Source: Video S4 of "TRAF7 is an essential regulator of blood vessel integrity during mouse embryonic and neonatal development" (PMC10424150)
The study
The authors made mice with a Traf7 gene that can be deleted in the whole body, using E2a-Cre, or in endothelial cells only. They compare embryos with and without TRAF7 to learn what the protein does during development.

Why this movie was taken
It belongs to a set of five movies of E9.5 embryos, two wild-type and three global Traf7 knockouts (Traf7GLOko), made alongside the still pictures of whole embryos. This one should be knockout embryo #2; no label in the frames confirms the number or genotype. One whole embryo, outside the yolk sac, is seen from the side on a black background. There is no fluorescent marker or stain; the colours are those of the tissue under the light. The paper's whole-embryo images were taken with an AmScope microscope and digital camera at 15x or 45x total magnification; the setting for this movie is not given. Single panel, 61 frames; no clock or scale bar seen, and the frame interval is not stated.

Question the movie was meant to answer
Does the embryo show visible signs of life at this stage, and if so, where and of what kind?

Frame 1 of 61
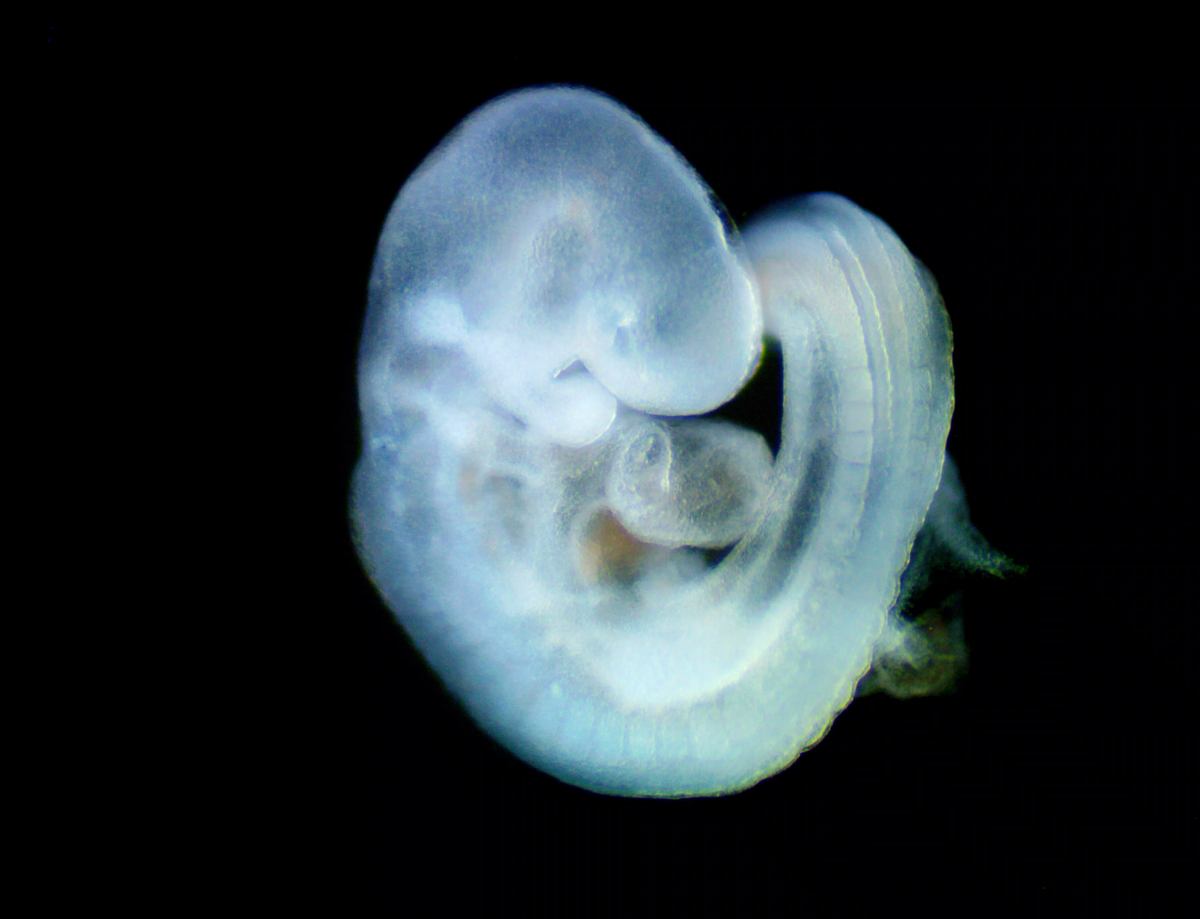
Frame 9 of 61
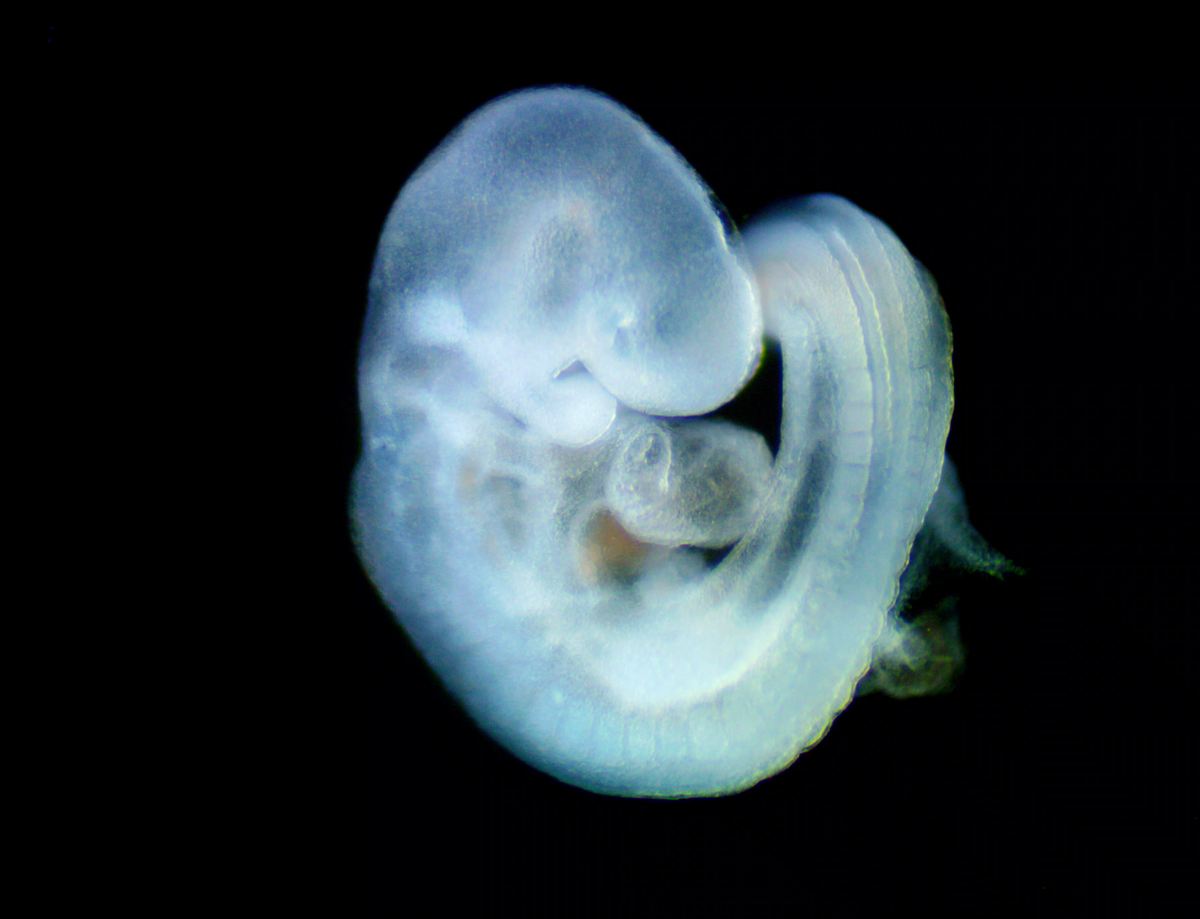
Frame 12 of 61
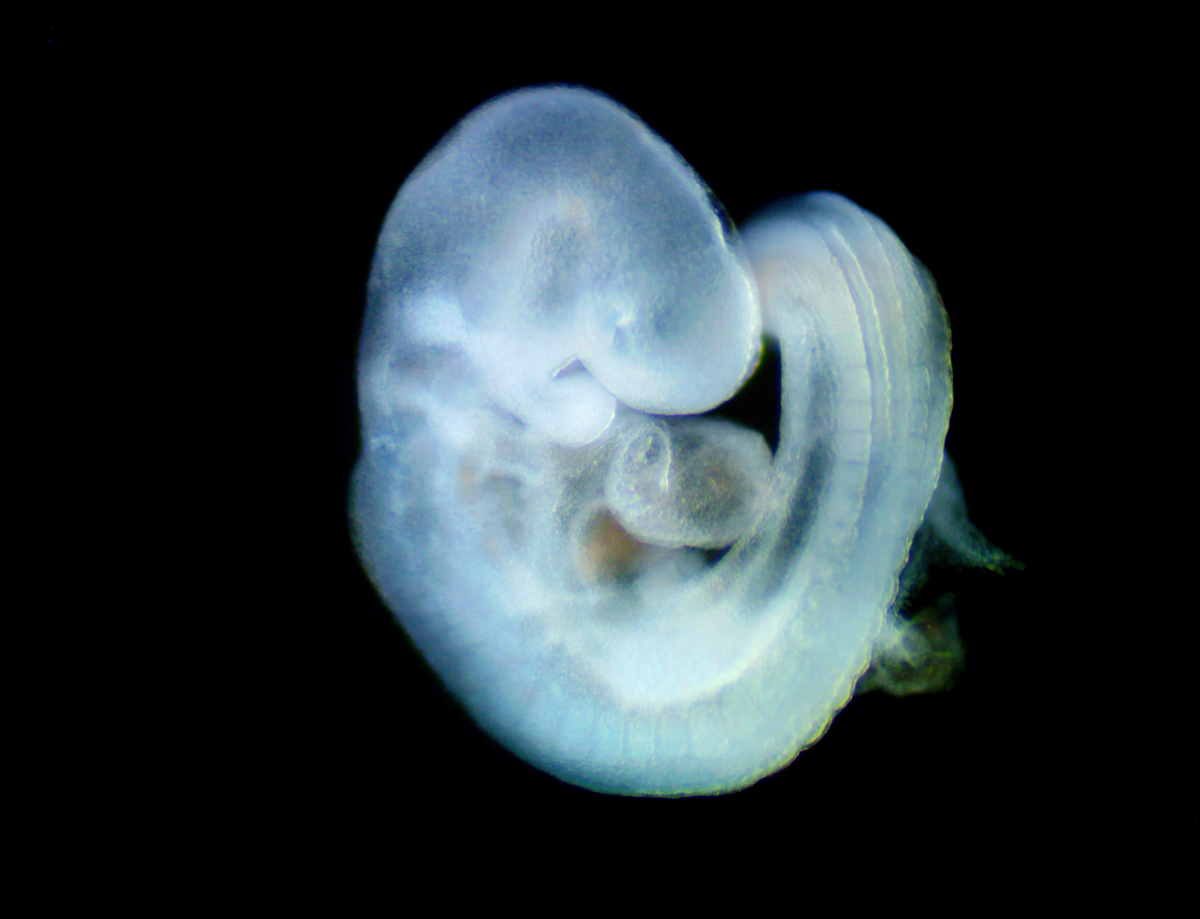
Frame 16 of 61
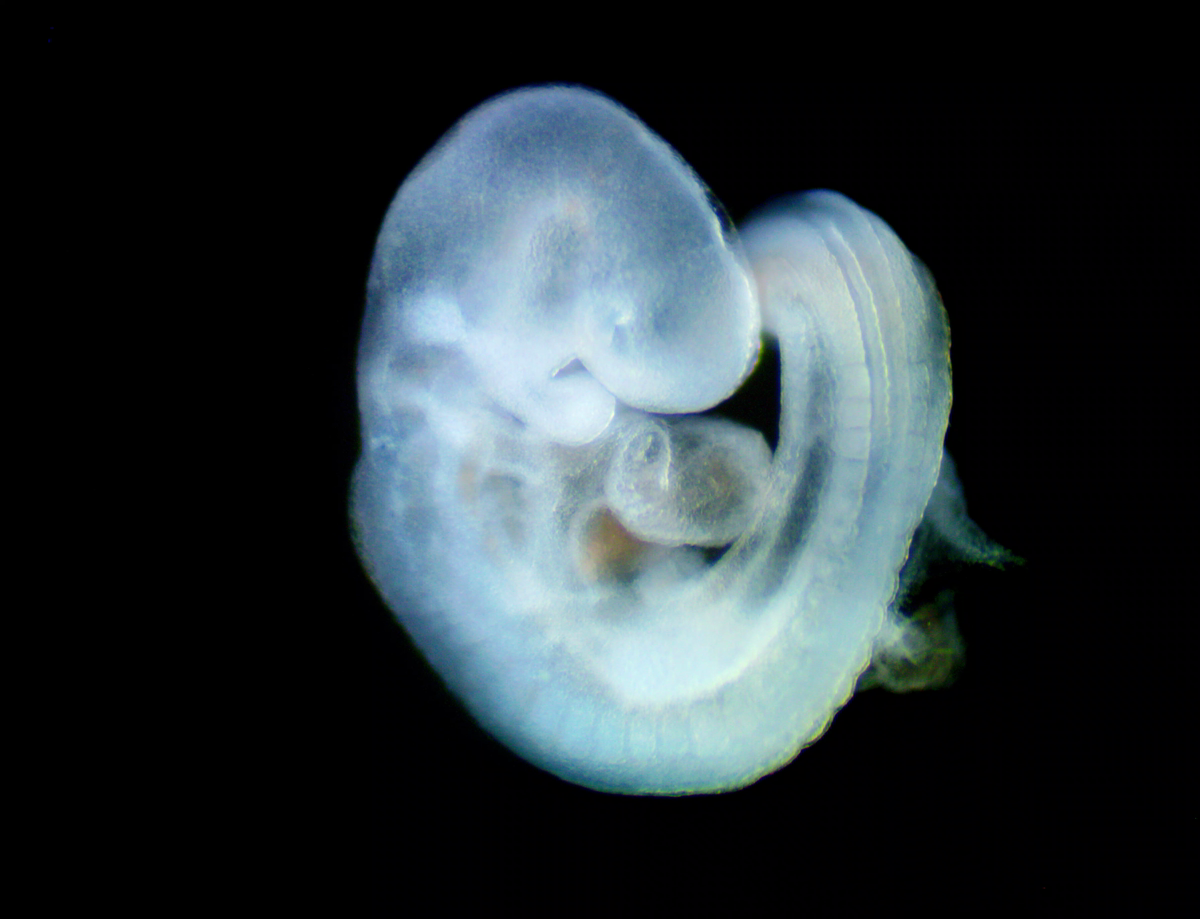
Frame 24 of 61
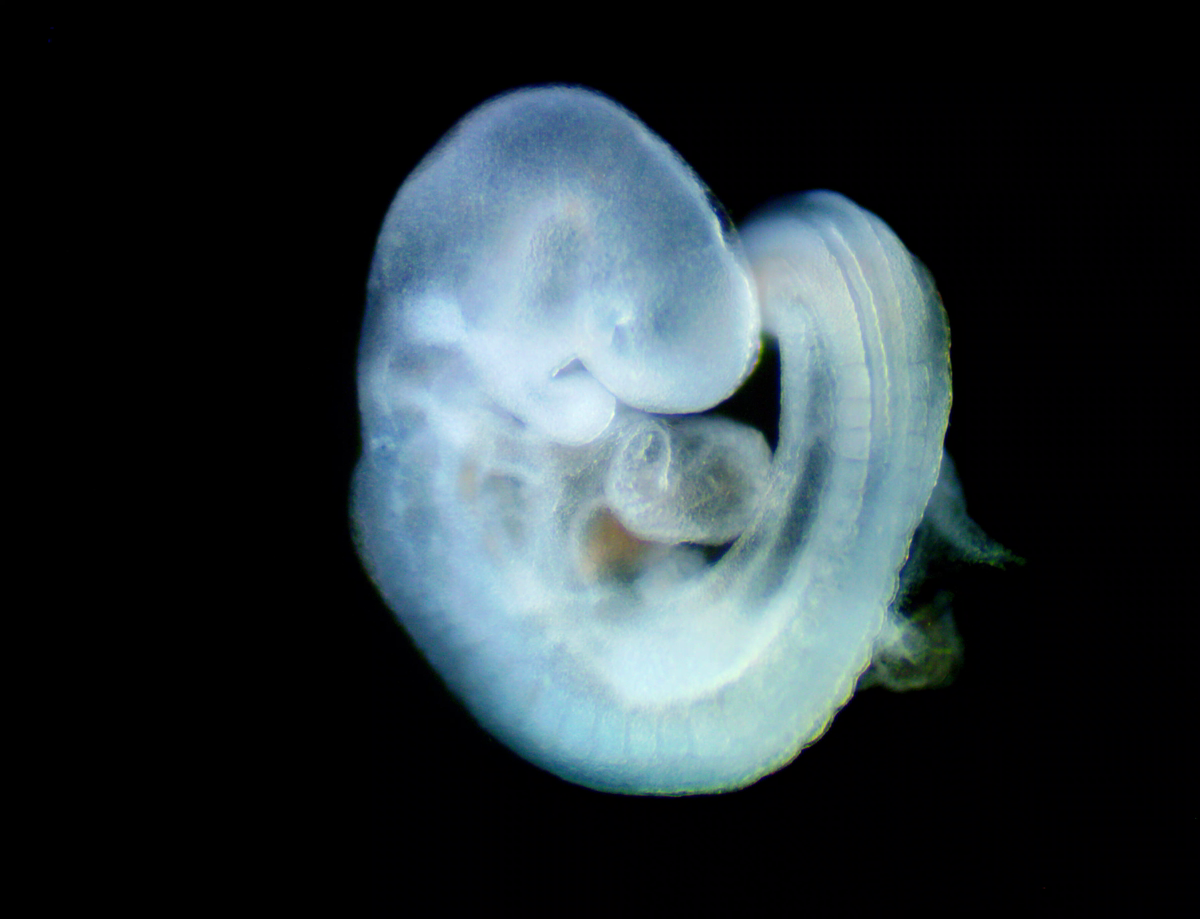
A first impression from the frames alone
Blood tint alternates between the two chambers, and the inflow region does not recharge when the ventricle is still. Seen: the inflow blood reddens with each ventricular contraction and pales as the ventricle fills; during frames 55-60 it stays pale and reddens again only at 61. Inference: if the tint reports blood volume, the inflow region is filled largely by ventricular backflow, with little fresh venous return, so the same blood may be shuttled. Established: this stage lacks mature valves, and the notes cite some backflow in wild types. An optical alternative is serious: the lower ventricular wall lifts at contraction and may simply uncover more of the red region.

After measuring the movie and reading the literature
Blood colour swaps between embryonic heart chambers each beat
In a movie of one dissected mouse embryo, the blood-coloured entry region of the heart reddened with all ten contractions of the ventricle and stayed pale through one missed beat, which fits blood moving to and fro in a heart without valves but does not prove backflow.

At E9.5 the mouse heart has no working valves (established), so blood can pass both ways between inflow and ventricle. The first reader saw the inflow redden as the ventricle emptied, and stay pale when the ventricle paused. In this movie both are real; what they mean is less certain.

Against a still trunk patch, ventricle and inflow tint run in antiphase in 10 of 10 beats. The result survives boxes drawn on anatomy (r = -0.85) and pixels chosen in the first half and tested in the second (-0.94). After beats about 5.2 frames apart the ventricle misses one: it fills and stays full, while whole-inflow tint is flat for four frames and rises only at frame 61. Frames are not frozen. This is one event, and in the strip nearest the ventricle a small refill is not excluded.

The reader feared an optical effect. A lifting white wall that bares darker tissue must lower brightness; about 40% of the tint change lies where that happens. Deeper in the inflow the tissue becomes both redder and brighter, and motion correction leaves most of the change. So uncovering is part of the signal, not all of it. Motion in depth is untested.

Two of my own claims did not survive checking. First, I had said that no embryo recharges its inflow between beats. When I added artificial refilling, the test usually missed it, since only two to six frames are available per interval. That claim is withdrawn. Second, the wild-type repeat is weak. Small areas chosen from the tint maps give antiphase in 4 of 4 other movies, but boxes drawn on anatomy give it in 2 of 2 other listed knockouts and 0 of 2 listed wild types. View, box placement and heart shape may account for this; with these numbers a TRAF7 effect can be neither claimed nor excluded.

Does the ventricle refill the inflow? Antiphase fits backflow, and Doppler OCT has shown strong retrograde flow in the primitive atrium and atrioventricular region of the E9.0 mouse, with net flow forward. It also fits an atrium that relaxes and draws venous blood while the ventricle contracts. The flat pause suggests weak venous supply, expected once the yolk sac is removed (inference).

The source paper uses the movies only to state that a heartbeat is visible; the passages, Figures 1, 2 and 4, graphical abstract and supplement text show nothing on flow. The observation is sound but ordinary. Tracked cells or Doppler with the yolk sac attached would settle the source of the blood.

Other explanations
1) Wall lift uncovers red tissue: true at the edge (about 40% of the tint change), fails inside the inflow; about 10% as sole cause. 2) The atrium relaxes and draws venous blood while the ventricle contracts, without backflow: same antiphase; only the flat pause (1 event) speaks against a supply that continues between beats; about 35%. 3) Stretch or tilt of the inflow alters optical path without flow: in-plane motion removes little, depth motion untested; about 10%. 4) Colour drift of the camera: opposite signs in the two chambers at beat frequency exclude it; under 2%. 5) A TRAF7 effect: cannot be judged. Chosen areas repeat in 2 of 2 listed wild types, anatomical boxes in 0 of 2 against 3 of 3 listed knockouts; view, box placement and heart shape differ, so this is no evidence for an effect, nor against it.

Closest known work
Nearest: PMC7712379 (opened in passages), review of mouse embryonic OCT: strong retrograde flow in the live E9.0 heart, including primitive atrium and atrioventricular region, with net flow forward. Same: valveless mouse heart at nearly this stage. Differs: Doppler-measured direction; the passages do not describe a missed beat. PMC2773122 (opened in passages): zebrafish, retrograde flow most pronounced at the AV canal before valves. PMC9409458 (opened in passages): review of valveless pumping. PMC4227466 (opened in passages): chick vitelline vein obstruction alters venous return. PMC3573061 (abstract only): KLF2 mutant mouse AV cushions. Left as new: only the flat inflow tint in one missed beat of one explant.

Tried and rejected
Recharge between ordinary beats: values above 0.5 in 1 of 9 (main), 2 of 8, 0 of 8, 0 of 14 and 1 of 9 intervals; positive control failed, even a 50% refill found in 4 of 9 (main) and 1 of 14 (KO1). Claim withdrawn. Anatomical boxes in listed wild types: no antiphase (+0.03, +0.43); sign-blind pixels give -0.24 in WT1 and +0.97 in WT2. A first WT2 ventricle box also gave +0.88. In wild types the ventricle area used lies in the lobe next to the inflow, whose identity I could not confirm. Chamber order by lag: -0.1 to +0.4 frame, mixed sign, below sampling. Frozen frames in the pause: frame differences normal. Vessel tint as flow direction: vessels not identifiable. Beats per minute: no frame interval found.

